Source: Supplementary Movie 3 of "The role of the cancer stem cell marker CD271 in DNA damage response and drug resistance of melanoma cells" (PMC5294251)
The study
The authors raise or lower the cell surface receptor CD271 (NGFR) in human melanoma cells and test what this does to gene expression, drug response and migration.

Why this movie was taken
It belongs to a set of four (Movies 1-4) comparing cells overexpressing GFP-tagged CD271 with GFP-only controls, in the A375 and MeWo melanoma lines. The caption does not say which line or construct is in this file; MeWo is likely but unconfirmed. A dense cell layer in a 96-well plate was scratched with a pin tool and imaged in an Incucyte ZOOM (x10) every 2 h for about 2 days. Grey is the transmitted-light image; green is GFP (free, or fused to CD271). Software overlays: yellow marks the wound area, blue the migration front. Single panel; printed clock day 0, 0:00 to day 2, 1:00; scale bar 300 µm, field about 1.43 x 1.97 mm.

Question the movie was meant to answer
How do these cells behave at the edges of a scratch wound over two days, and how does the wound area change, if at all?

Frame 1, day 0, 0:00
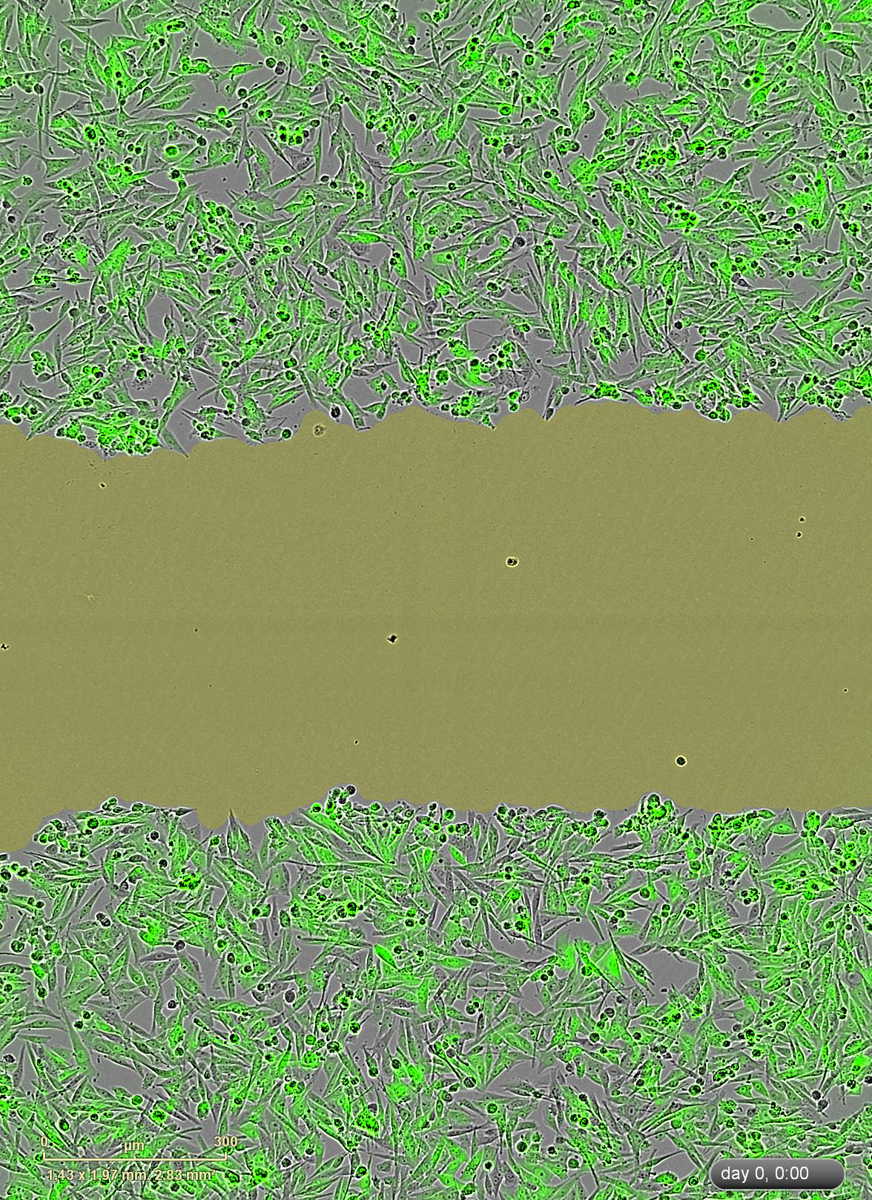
These human melanoma cells derive from the melanocyte lineage, which arises from the neural crest, and a scratch has just given them free space on two sides. Elsewhere, such cells usually enter a gap by extending actin-rich protrusions, gripping the substrate through integrins and pulling the rear forward, often as loosely connected individuals rather than a tight sheet. Division can also add cells behind the edge. CD271, a neurotrophin receptor of the neural crest, can influence adhesion, survival and motility, so the experiment asks whether raising it changes how cells enter the wound. GFP reports expression of the construct, but its spread through the cell bodies at this magnification cannot tell me whether it is free or fused to CD271.

The system is at its starting point: the wound is about 0.6-0.65 mm wide and empty apart from a few isolated rounded bodies or debris. Most cells behind it are spread, spindle-shaped and variably GFP-positive, in a dense layer that still contains bare patches. They point in many directions, with no general alignment toward the gap. Rounded cells cluster along both margins, probably detached or injured by the pin, although rounded cells deeper in the layer could be dividing, dying or loosely attached. A single frame cannot separate these.

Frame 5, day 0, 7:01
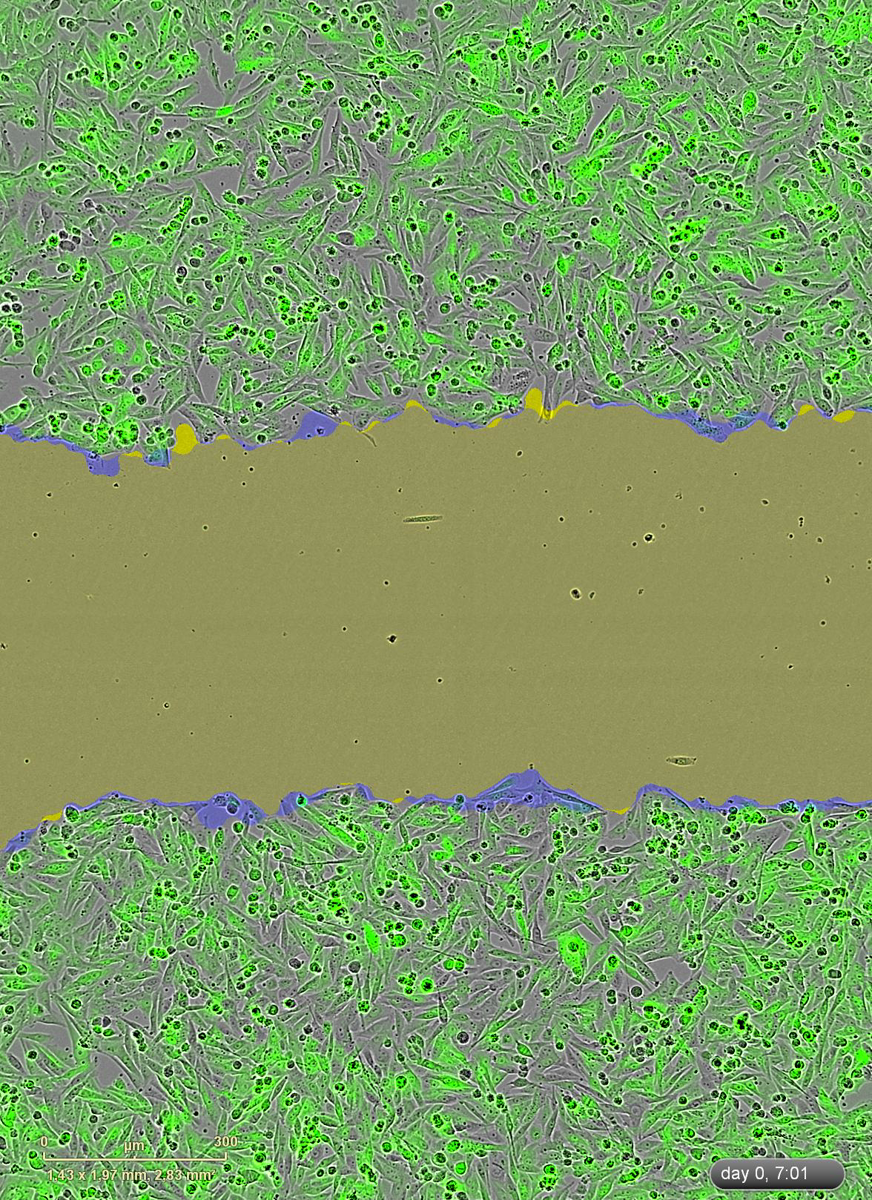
The margin cells are recovering from the scratch and starting to re-spread rather than closing the wound: the gap remains roughly 0.6 mm wide. In the first hour the edge mainly reshuffles, with small local retreats where cells probably let go or rounded up. From about 3 h, flattened cells push out in patches, most clearly as a broad tongue on the lower margin that reaches some 65 µm into the gap by 7 h, while neighbouring stretches barely move. This unevenness suggests local protrusion and adhesion, not a sheet advancing together.

At least one rounded body in the gap was a living cell, since it attached and elongated into a spindle by about 3 h; a second spindle also formed from a small body that appeared in the gap by 1 h. The bare substrate therefore supports adhesion. Behind the edge, cells flatten and partly fill the bare patches, so spreading goes into the layer's own spaces as well as the wound. Many rounded cells persist, their fate still unclear.

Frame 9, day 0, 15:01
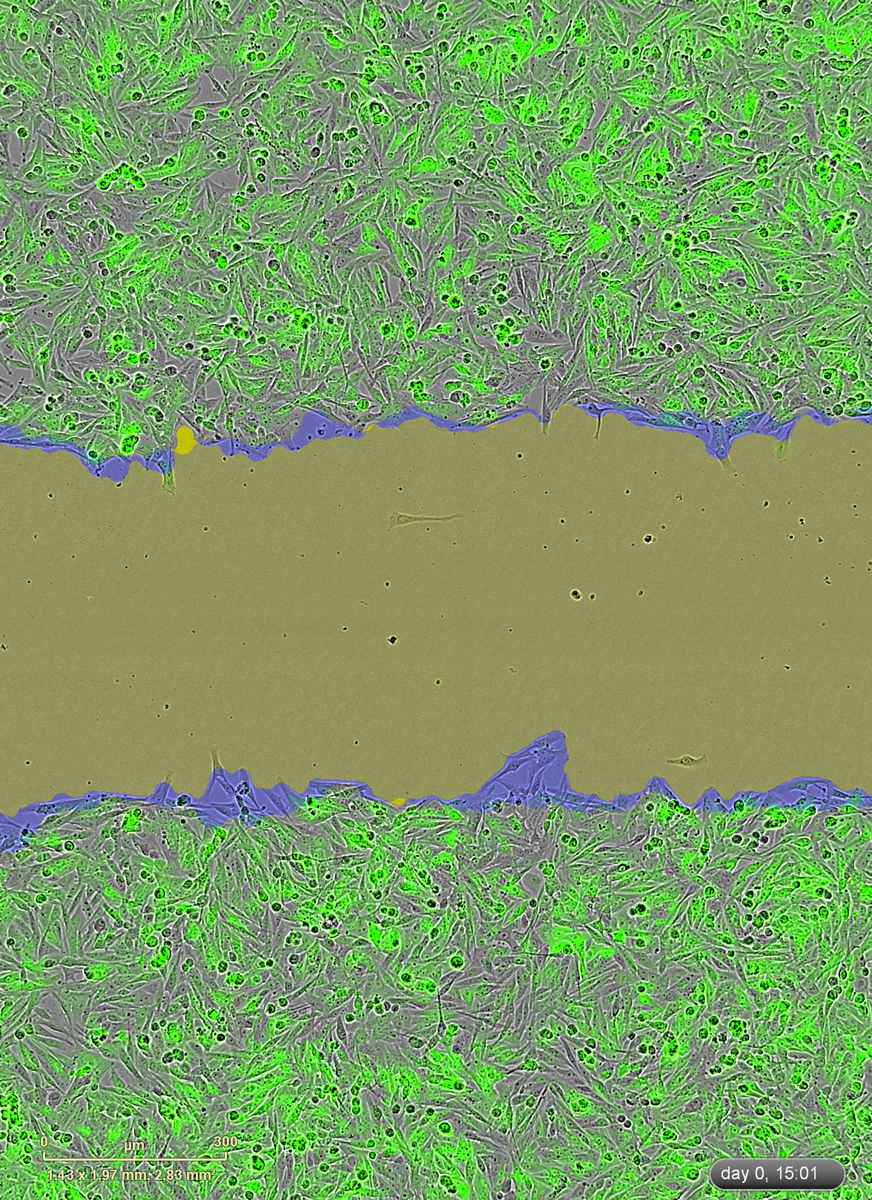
The wound edge now advances through a few local groups of cells, while most of the margin gains little ground. The lower tongue, which contains several flattened cells, has grown from about 65 to 120 µm into the gap, or roughly 7 µm/h. A second group on that margin and a smaller point on the opposite one also push out, and thin processes appear elsewhere. Away from these groups the wound is still about 0.6 mm wide. The tongue's cells stay in contact, so leading cells may be making room for followers, though division could also contribute.

The two isolated spindles have all the space they need yet stay put: one lengthens to about 120 µm and the other extends fine tips. Lack of room therefore cannot explain their slow movement; probably their protrusions are not coupled to sustained body displacement. Behind the edge, rounded cells become fewer and the bare patches shrink. One large, bright rounded cell visibly flattens, so re-spreading explains part of this; loss or completed mitosis could explain the rest.

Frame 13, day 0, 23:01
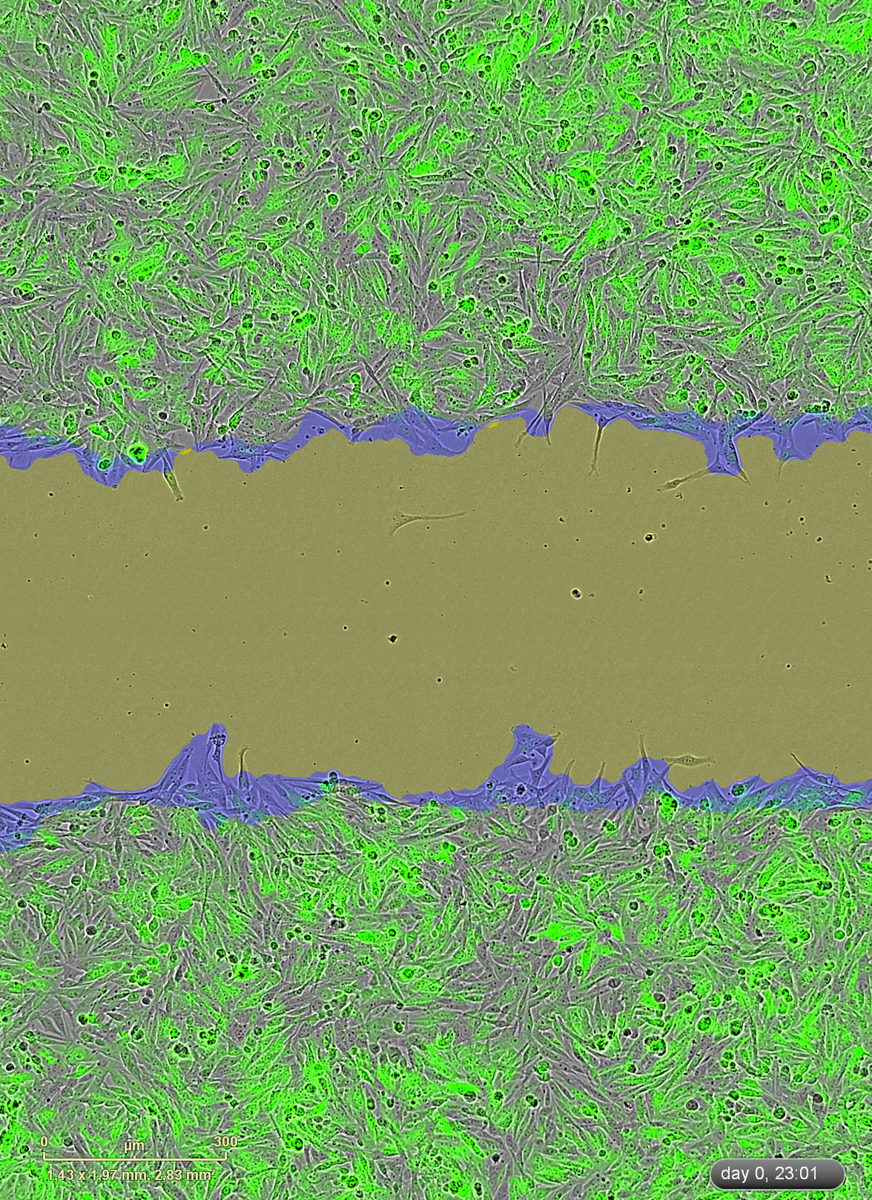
Cell groups take turns leading into the wound, so each stretch of front gains ground in bursts. The first tongue stalls: its tip stays about 120-135 µm beyond the original edge while its leading cells turn and change shape, so protrusion continues without net advance. Meanwhile the second lower group extends from roughly 60 to 135 µm, about 9 µm/h, its cells long and pointed into the gap. A dark, granular rounded body rides forward to its tip, perhaps a damaged cell or debris carried on its neighbours. Probably, sustained advance needs a lead cell to keep its polarity and grip while followers stay attached.

On the upper margin, part of the edge gains some 50 µm, a process stretches to about 100 µm, and one spindle extends out beside a pointed group without clearly separating. The two isolated spindles still stay put. The layer behind is nearly continuous, so crowding may now add some push. The gap averages 0.53 mm and is 0.5-0.58 mm wide in most places. Deep in the layer GFP has risen since the start, but within about 50 µm behind the original edges it has not. Cells in both tongues also look weak, though the overlay dims them, so bright expression does not mark the leaders.

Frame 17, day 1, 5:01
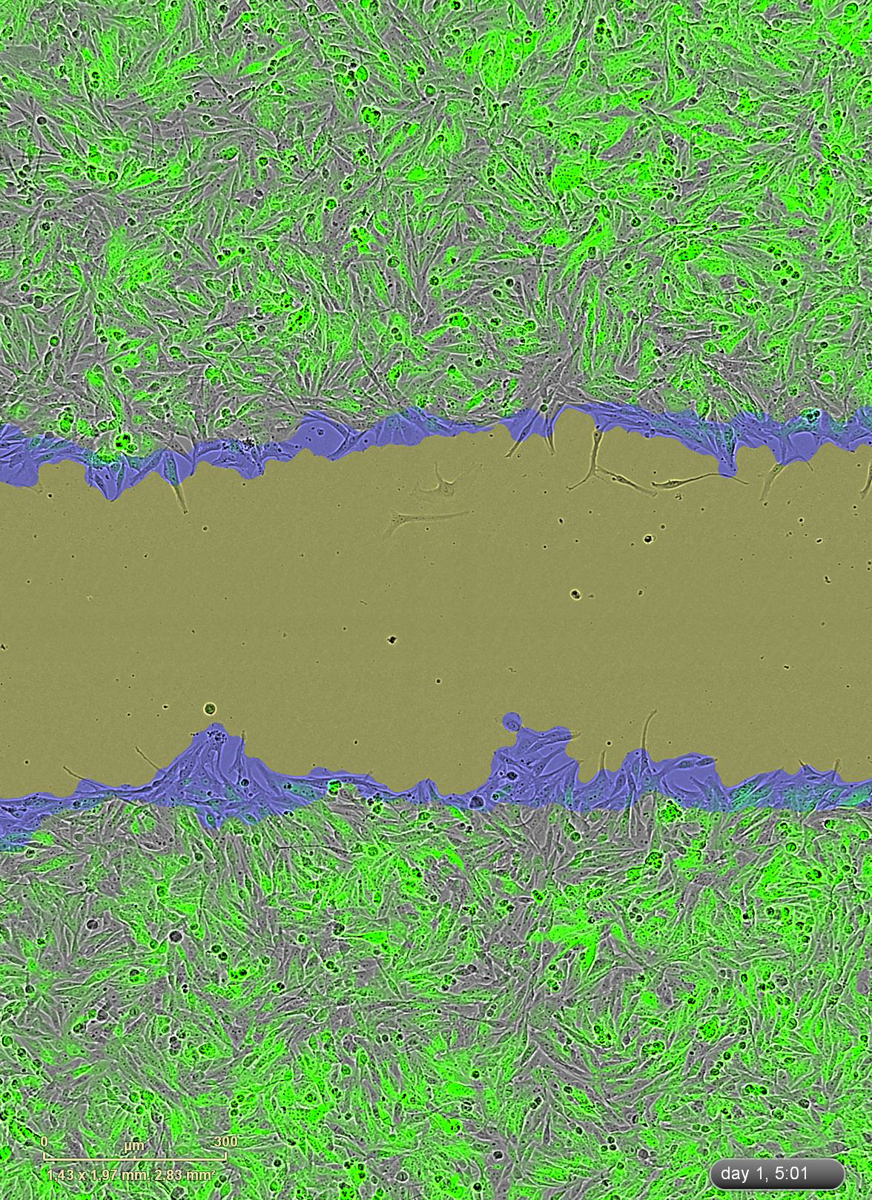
The margin now sheds single cells, so the front loses ground where contacts break. On the upper edge, a broad, flat protrusion first pushes about 25 µm farther; at 1:00 its cell body already lies mostly in the gap, and by 3:02 it is free and the margin behind it has pulled back. The cell becomes multipolar yet moves nearly 40 µm farther from the margin by 5:01, so it can migrate without its neighbours, at least briefly. The break probably came when traction exceeded weak cell-cell adhesion. Beside the pointed group, the spindle comes free by 3:02 and stands about 45 µm farther along, while a second spindle, still tethered to the narrowing group, takes its place. A second body was already stretched out at the group's tip at 1:00, so another escape fits better than a division.

On the lower margin, both tongues thicken at the base with little gain at their tips, suggesting followers catch up with stalled leaders. The front also spreads out to the formerly isolated lower spindle and incorporates it. At the first tongue's tip, a cell that had stretched out a process shortens and rounds. At the second tongue, a rounded body now lies just ahead of the tip, where an attached cell stood at 3:02: detachment, mitosis and death are all possible. The wound averages 0.51 mm, 0.45-0.56 mm in most places.

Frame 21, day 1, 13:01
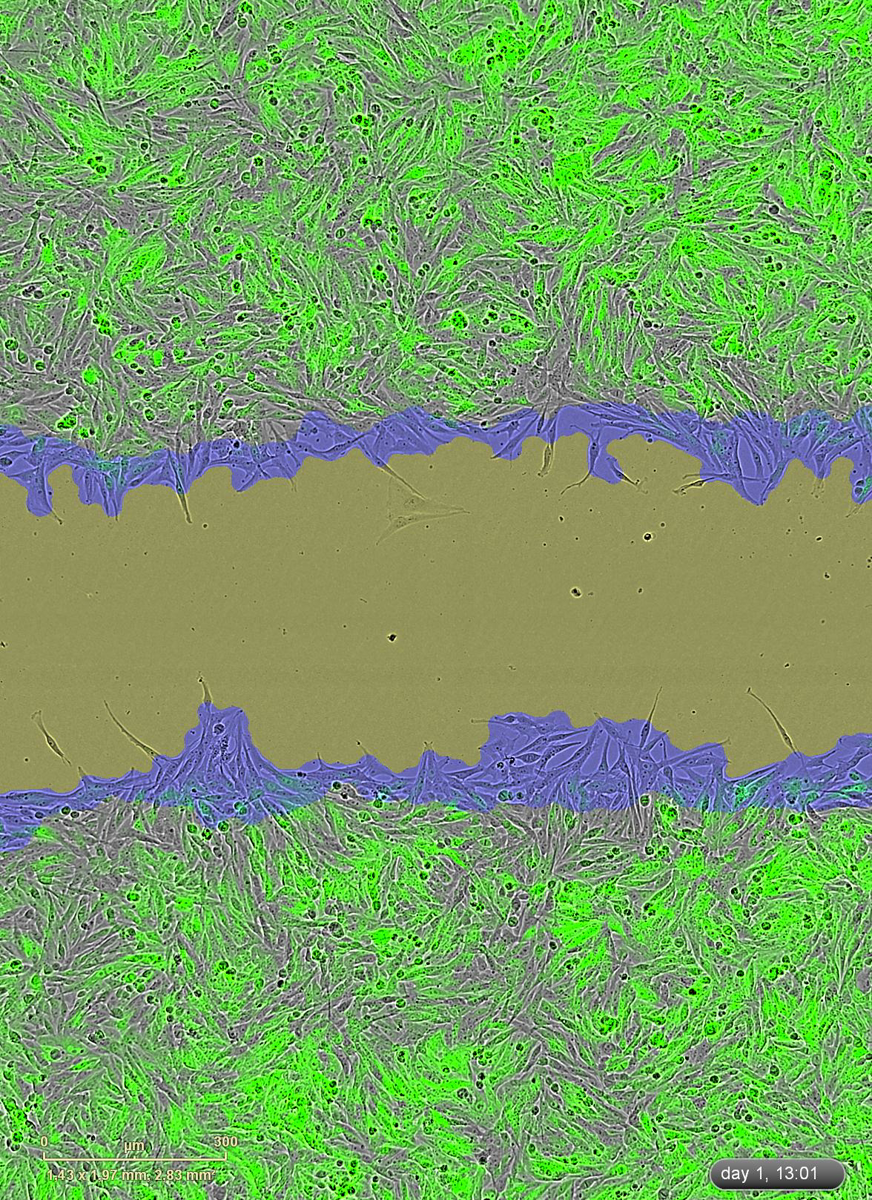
The lower front now gains ground mainly by widening, and closure speeds up: the mean gap narrows by about 7 µm/h, against about 4 µm/h before. The first tongue joins the bulge beside it, turning a group about 150 µm wide into a plateau of roughly 400 µm, while its tip ends near where it began. Its cells are stretched, with thin gaps between them, so spreading and migration explain much of this. The rounded cell at its tip flattens and elongates by 7:01, so it was alive. The body ahead of the second tongue is gone by then, and a slender spindle stands near its place, perhaps the same cell re-spreading or one of its daughters. That tongue gains only about 30 µm.

Division also probably adds cells at the upper front. The spindle tethered to the pointed group rounds into a compact, GFP-bright ball at 7:01, two touching cells stand there at 9:01, and both are elongated by 11:01; rounding makes the cell thicker, which can explain the brightness. The freed upper cell shifts about 60 µm, mostly along the wound, and settles beside the isolated spindle, so it can move, though not persistently forward. Elsewhere a spindle comes free of the lower margin, and the pointed upper group advances about 50 µm. The gap averages 0.45 mm, 0.39-0.51 mm in most places and about 0.37 mm at the second tongue.

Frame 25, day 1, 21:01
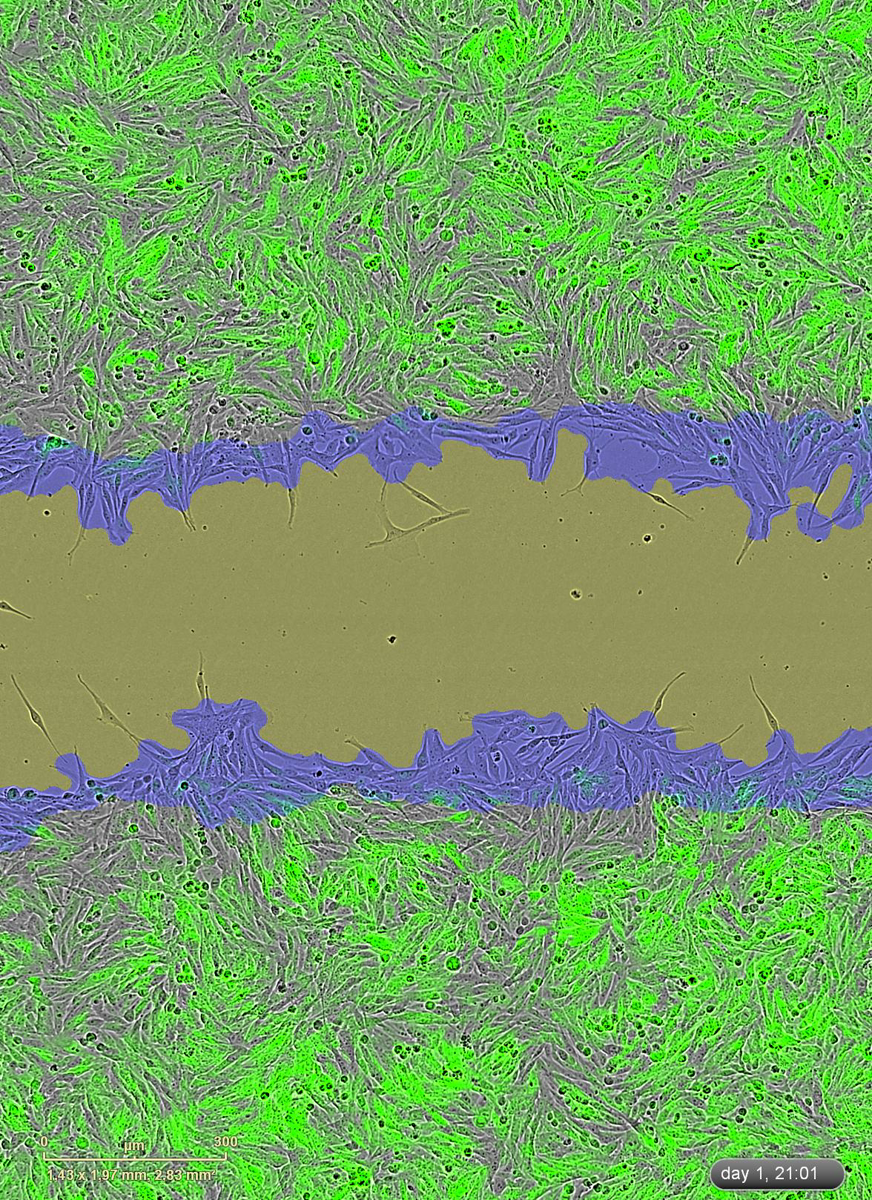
The upper front now does most of the advancing, and breaks in contact no longer always cost ground. A spindle freed from this margin earlier, in touch with it again at 13:01, lies free by 19:01, and is probably back in contact by 21:01 because the edge behind it moves up. Detachment and following therefore alternate, as expected of weakly adhesive cells. The smooth area just behind it could be a very thin lamella or bare ground inside the overlay.

The isolated upper spindle finally moves: after holding its place from 15:01 on day 0 to 13:01, it slides its cell body about 55 µm along the wound while the freed cell beside it shifts across it. Contact with a neighbour may have prompted this, but one case cannot show it. Farther along, elongated cells converge on a point whose tip gains about 60 µm (7-8 µm/h), probably pulling in a shared direction. A rounded GFP-positive pair appears behind it; division is possible but unproven.

Below, the second tongue's end widens from about 80 to 150 µm with little forward gain, while the plateau holds. Two spindles near it move 40-60 µm into the gap, so single cells can advance, though slowly. The wound remains open, about 0.35-0.48 mm wide.

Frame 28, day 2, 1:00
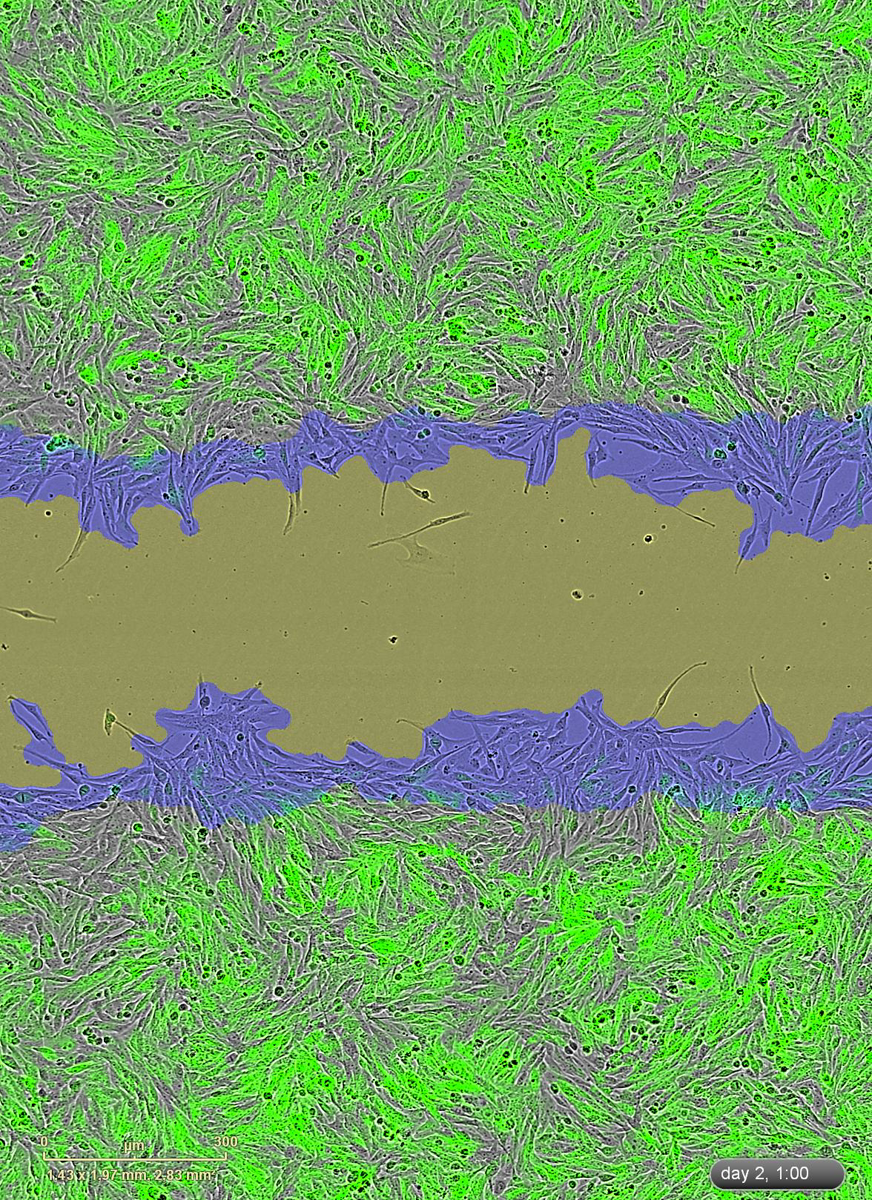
Division now probably adds cells at several places along the front. At 23:01 two rounded, GFP-filled cells near the upper point each carry a dark bar across the middle, as expected where condensed chromosomes exclude GFP or a cell is being cut in two; an hour later both places hold elongated cells. In the notch of the upper margin, the fork-tipped cell gives way to a rounded, touching pair by 0:00, and elongated cells occupy the spot an hour later. Below, two short spindles lie side by side at 23:01 where one long spindle stood two hours before. Two other spindles in the gap round up by 0:00: one beside the freed upper cell, and one near the second lower tongue, whose GFP looks brighter probably because the cell is thicker. By 1:00 both are irregular with a thin process; division is likely, but injury cannot be excluded.

Migration still adds ground unevenly. The second tongue's end widens from roughly 150 to 220 µm, while the upper point gains at most 20-30 µm. Some apparent gain is only bare ground enclosed in the overlay as separate cells touch the front. After two days the mean gap has narrowed from 0.63 to 0.38 mm, 0.30-0.45 mm in most places, without closing. With line and construct unconfirmed, this cannot be credited to CD271.

